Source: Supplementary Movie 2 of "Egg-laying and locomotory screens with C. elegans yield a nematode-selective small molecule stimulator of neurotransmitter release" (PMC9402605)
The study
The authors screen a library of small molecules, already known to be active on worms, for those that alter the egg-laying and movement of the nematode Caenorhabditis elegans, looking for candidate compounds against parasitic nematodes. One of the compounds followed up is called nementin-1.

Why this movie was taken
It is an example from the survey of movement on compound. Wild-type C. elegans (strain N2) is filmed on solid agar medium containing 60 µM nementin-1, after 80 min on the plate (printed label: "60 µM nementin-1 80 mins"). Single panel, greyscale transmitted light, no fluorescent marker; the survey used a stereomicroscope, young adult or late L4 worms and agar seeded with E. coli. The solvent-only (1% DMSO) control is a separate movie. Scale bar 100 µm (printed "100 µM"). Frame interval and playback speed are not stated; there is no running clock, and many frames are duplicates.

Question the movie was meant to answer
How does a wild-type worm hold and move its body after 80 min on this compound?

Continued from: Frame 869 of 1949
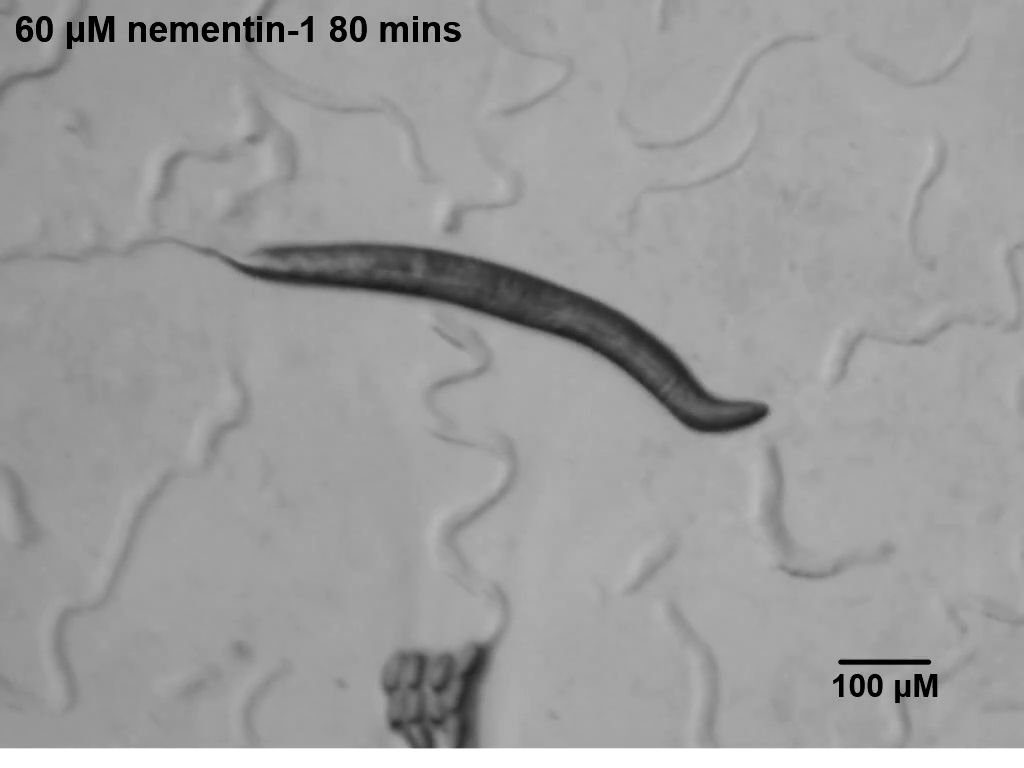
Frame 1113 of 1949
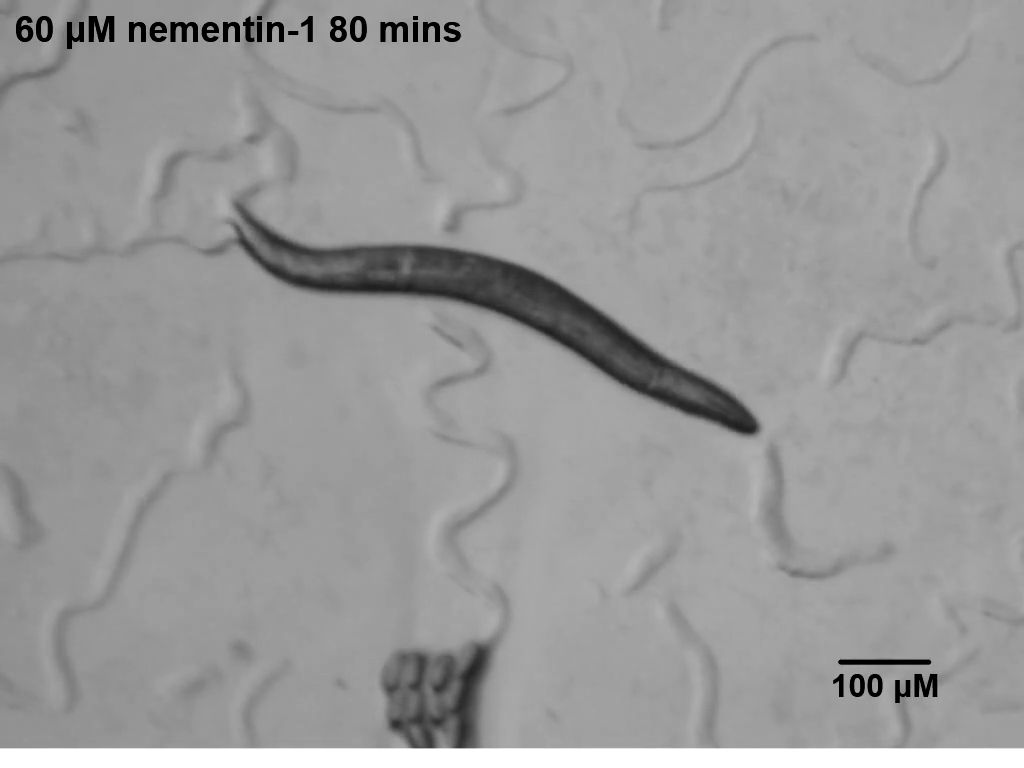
The motor system now recruits the tail, until now nearly straight, in what looks like a short, incomplete reversal. Early in the interval the posterior muscles start bending the tail out of its groove to one side. The bend soon deepens into a hook that reaches into the rear trunk and is largely held, while the midbody landmark slips back by roughly 27 µm, later about 43. Near the end the hook opens and the midbody recovers nearly two-thirds of that distance.

In other work, A-type cholinergic motor neurons drive bends from tail to head in reversal. That fits this backward shift, but the bend does not clearly travel through the midbody, so posterior contraction or recoil could contribute.

The nose is not carried along to match. The front first lengthens as the midbody slips back, then shortens by about 30 µm, or 7%, as the midbody comes forward, which suggests that tone on both sides fell and then rose again. The head meanwhile swings to the opposite side, back again, then straightens and narrows, so head and tail are active with little net travel. My picture of a posterior merely pulled along now needs correcting: its muscles can bend strongly. Poor coordination is more likely than general weakness, though normal dwelling is still possible.

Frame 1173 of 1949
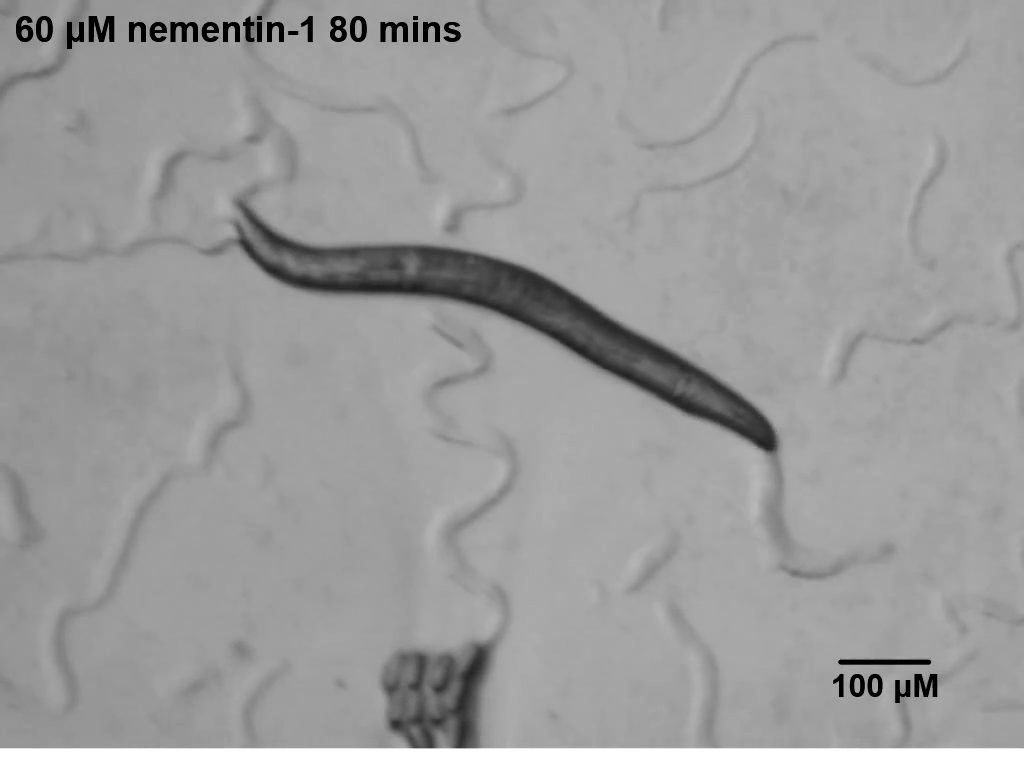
The motor system now lets the front of the worm re-extend after the partial reversal, while the posterior muscles keep their bend. The nose creeps forward as the front trunk straightens, then almost stops. In a late, quicker step the head muscles bend the tip to one side and the pale line behind the head slides forward. Overall the nose and that line advance by roughly 25 to 30 µm, against only about 5 µm for the midbody landmark and slightly less for the tail.

Most of the movement is therefore anterior lengthening, partly by unbending and probably partly by falling tone in muscles on both sides. The late step may add weak forward drive. The tail hook stays almost unchanged in place, so it does not behave like a travelling wave. Sustained posterior contraction could hold it, but so could passive resistance from the agar. Front and rear are thus doing different things, which favours poor coordination between segments, though a pausing worm could look alike.

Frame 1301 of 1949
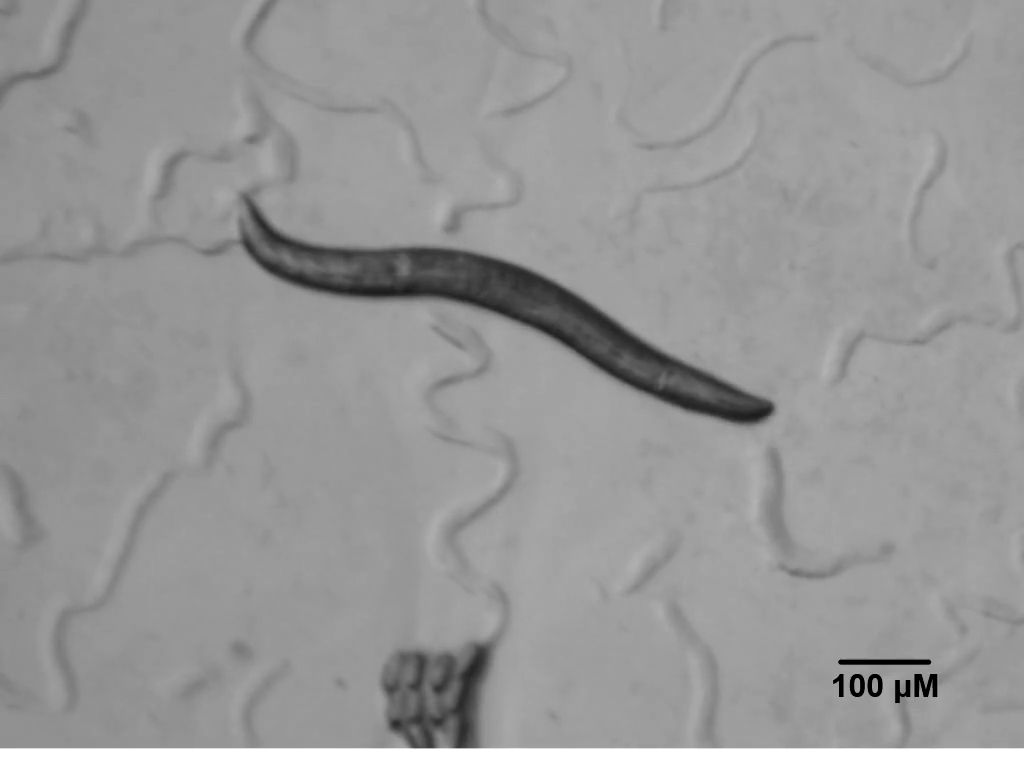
The motor system reverses the head bend and draws the worm back slightly, giving up much of the preceding extension. The muscles that had curled the nose to one side release and the head straightens. Their opponents then curl it the other way, moving the tip sideways by about 40 µm. The bend reaches past the pale line behind the head, leaving a shallow counterbend ahead of the midbody curve.

That line ends roughly 20 µm back and the midbody landmark about 11 µm back, after an abrupt backward step that is partly recovered before the midbody drifts back again. The front does not simply shorten. It first shortens by a few percent, lengthens again as the midbody slips back, and then shortens by about 20 µm, or 4%, before partly recovering. Muscles on both sides are therefore probably releasing and regaining tone together. The tail tip does not retreat; its hook tightens a little instead. Weak A-type drive may be pulling the trunk back, though elastic recoil could contribute.

Head, midbody and tail now form a near-complete S, so posture alone does not show a loss of alternating bends. What remains poor is propagation: no bend clearly travels along the body, although normal dwelling is still possible.

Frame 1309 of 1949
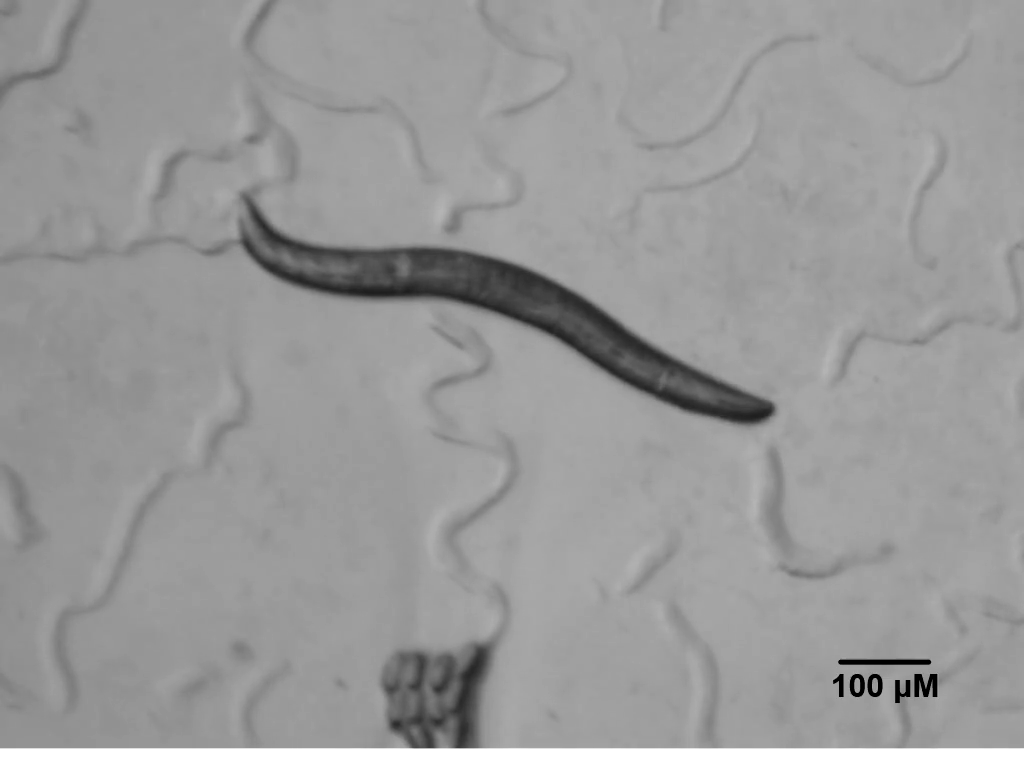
The motor system essentially holds its posture. The trunk just ahead of the midbody shifts sideways by only 1 to 2 µm, toward the side to which the nose curls, while the neck around the pale line moves by about 1 µm the other way. The S-shaped bend thus deepens very slightly. The nose and the pale line stay in place along the body, and the midbody landmark and tail hook do not move detectably. The backward drift seen just before has therefore stopped, and the length of the front is unchanged.

The muscles on the inner sides of the two curves may be holding a steady contraction, or the worm may simply rest in the shape set by the agar and its cuticle. No bend moves on toward the tail, so the worm gains no travel. So brief a hold cannot separate a drug effect from an ordinary pause.

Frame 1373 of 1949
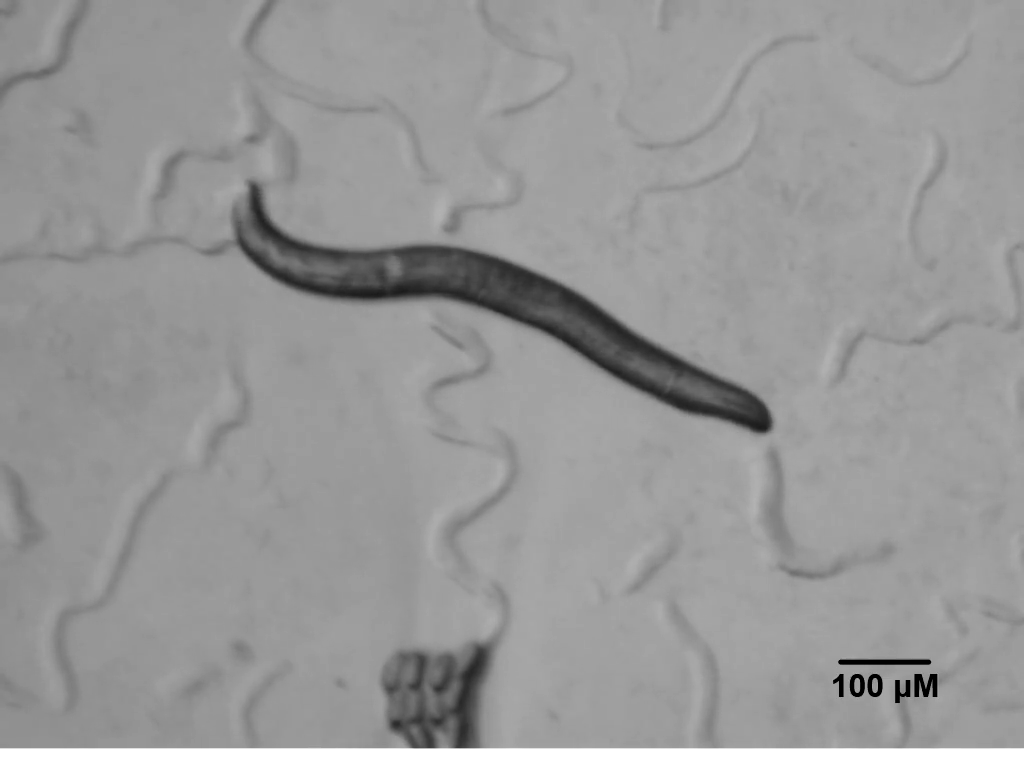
The motor system lengthens the front trunk while pushing the two ends of the worm in opposite directions. First the head muscles slowly release their bend, so the nose straightens. The pale line behind the head then creeps forward by roughly 10 µm as the opposing muscles begin to curl the nose to the other side. In a late, quick step the midbody landmark slips back by about 10 µm, the tail tip moves back a little farther and its hook deepens, and the head curls more strongly.

The stretch between line and midbody gains about 20 µm, or 6 to 7% along its midline, more than half of it in that late step. Flattening of its counterbend would not lengthen the midline, so this is probably falling muscle tone on both sides, letting internal pressure and elastic cuticle push outward. The backward slip could reflect weak A-type drive, but with no matching retreat at the pale line it is not a whole-body reversal. Head and tail again act without a linking wave, which supports poor coordination between segments, though dwelling remains possible.

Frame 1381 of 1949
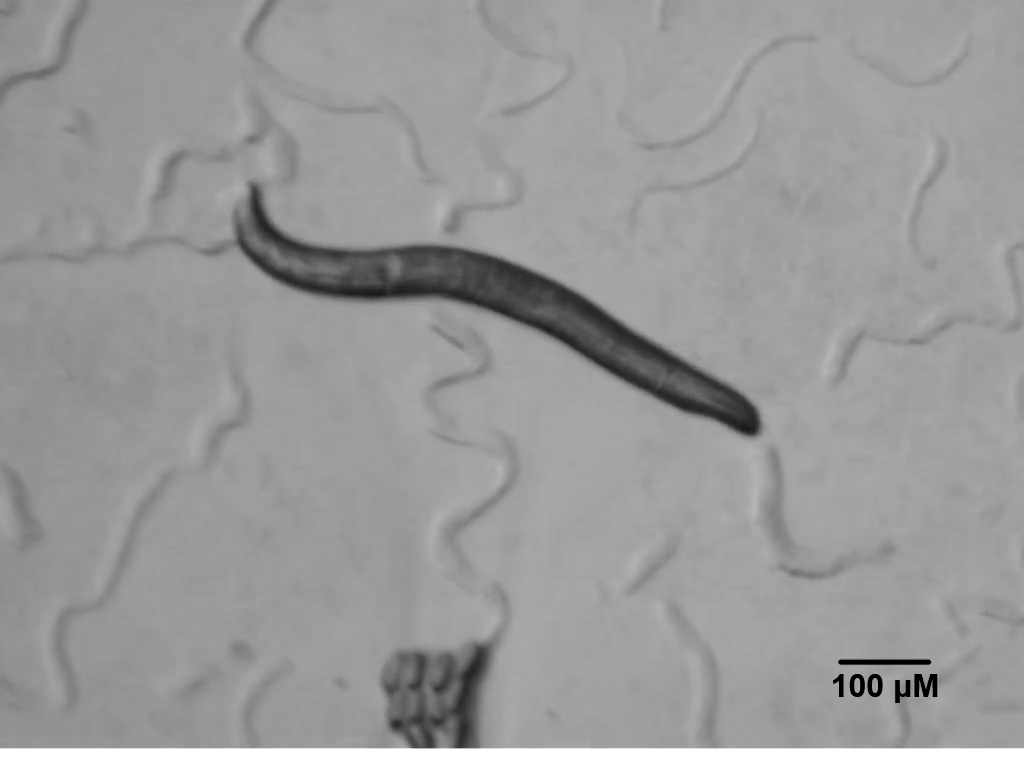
The motor system now pulls the front of the worm back while the rear holds its place, undoing much of the lengthening just seen. The nose and the pale line behind the head retreat together by roughly 10 µm, so this is more than a head swing. The line leads early, and the nose keeps drawing back and curls a little more to the same side. The midbody landmark and tail hook do not move detectably.

The stretch from line to midbody therefore shortens by about 3%. Little extra bending appears there, so muscles on both sides have probably regained some tone, although elastic recoil could contribute.

Weak A-type drive reaching only the anterior could also pull it back, but in this brief interval no bend travels and the tail does not retreat, so this is not a whole-body reversal. Front and rear have moved back at different times, which suggests weak coordination between segments, though a dwelling worm could do this too.

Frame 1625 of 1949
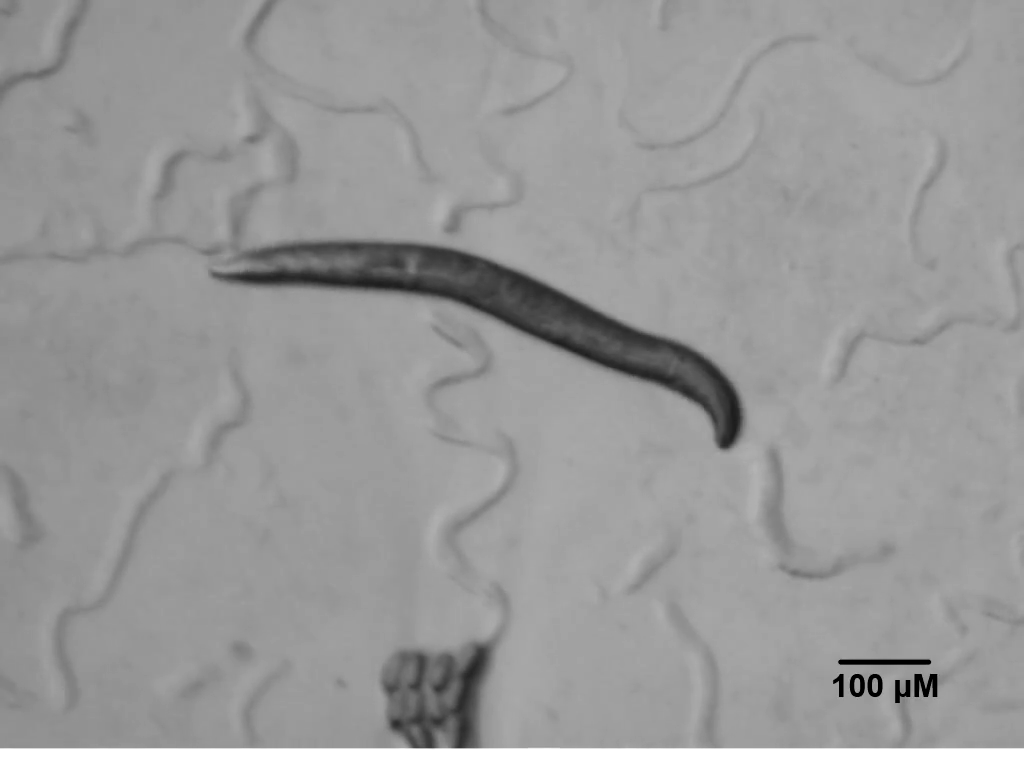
The motor system now releases the long-held tail hook and bends the tail the other way, so the hook was not a fixed contracture. After a near-still start, the hook opens and the tail sweeps across, joining the midbody curve in one long arc. Muscles on one side have therefore relaxed while their opponents contracted. After a brief hold, the tail straightens and its tip, drawn out to a fine point as a nematode tail is, reaches backward.

The midbody landmark advances by roughly 26 µm, mostly during the opening and sweep, while the nose first gains about 10 µm and then holds. The front from midbody to nose therefore shortens by about 3 to 4%. Weak forward drive or the tail's push against the agar could move the midbody, and without matching travel at the head this compresses the front.

Late on, head muscles form a deep hook and pull the nose tip back, with a further small shortening of the trunk behind it. Both ends bend strongly, but no bend clearly links them, which again favours poor coordination over weakness, although dwelling remains possible.

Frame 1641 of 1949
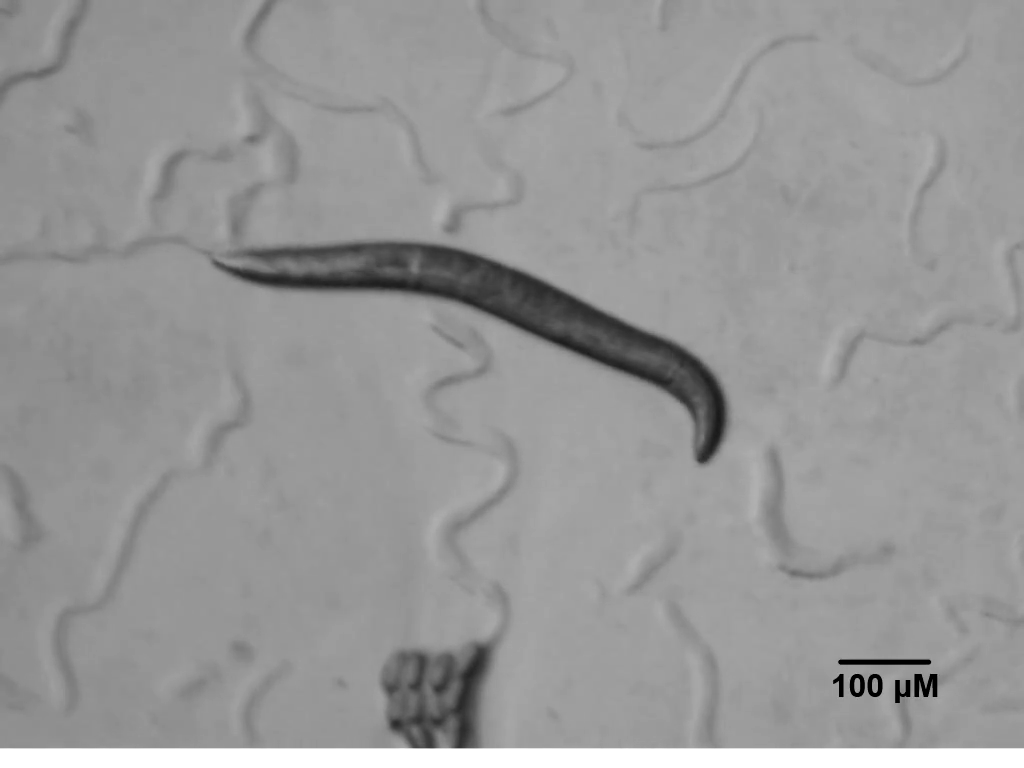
The head motor circuit now passes part of its bend back into the front trunk. Head muscles first carry the hook further toward the same side, moving the nose tip about 20 µm sideways. The pale line behind the head then shifts about 10 µm toward that side as the tight hook broadens into a rounder curve. Late on, the nose straightens slightly and extends by roughly 10 µm while the bend stays in place behind it.

A bend easing at the tip as it gains ground farther back fits coupling through motor neurons or stretch feedback, though the front trunk could simply be pivoting against the agar. The midbody landmark creeps only about 3 µm toward the probable head, near the limit of resolution, and the midbody curve does not travel, so this produces almost no travel.

The probable tail tip also flicks sideways by about 12 µm, back toward its groove. Its muscles are again active, but no bend links the two ends.

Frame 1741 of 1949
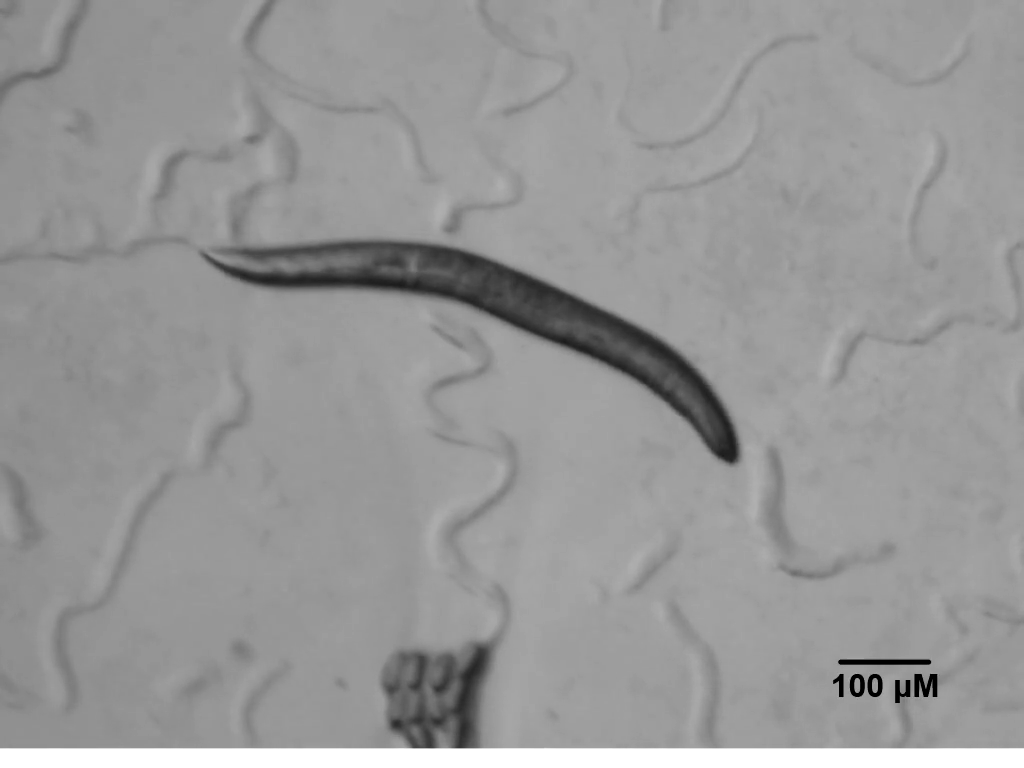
The motor system lets both ends of the worm unbend and extend, with a small backward slip of the midbody. The probable head opens its hook: its tip first reaches forward by roughly 15 µm, then swings outward, nearly pauses, and finally draws back by about 10 µm. The pale line behind it stays almost in place, so this is mainly local release of the contracted muscles, perhaps with opposing muscles pulling.

As the hook opens, its remaining curve sits farther back, and late on the counterbend in the front trunk flattens to leave a longer arc. Motor-neuron coupling may spread this activity, though passive elastic recoil could look similar.

Partway through, at about frame 1690, the midbody landmark jerks back by about 8 µm and the rear by about 5 µm while the front lengthens, and the midbody then regains half of this. The probable tail also straightens, and its tip ends roughly 15 µm back. The head does not retreat with the step, so it is not a whole-body reversal; a quick fall in tone on both sides would fit better. Release at both ends argues against permanent contracture, but again yields almost no travel, as ordinary dwelling could.

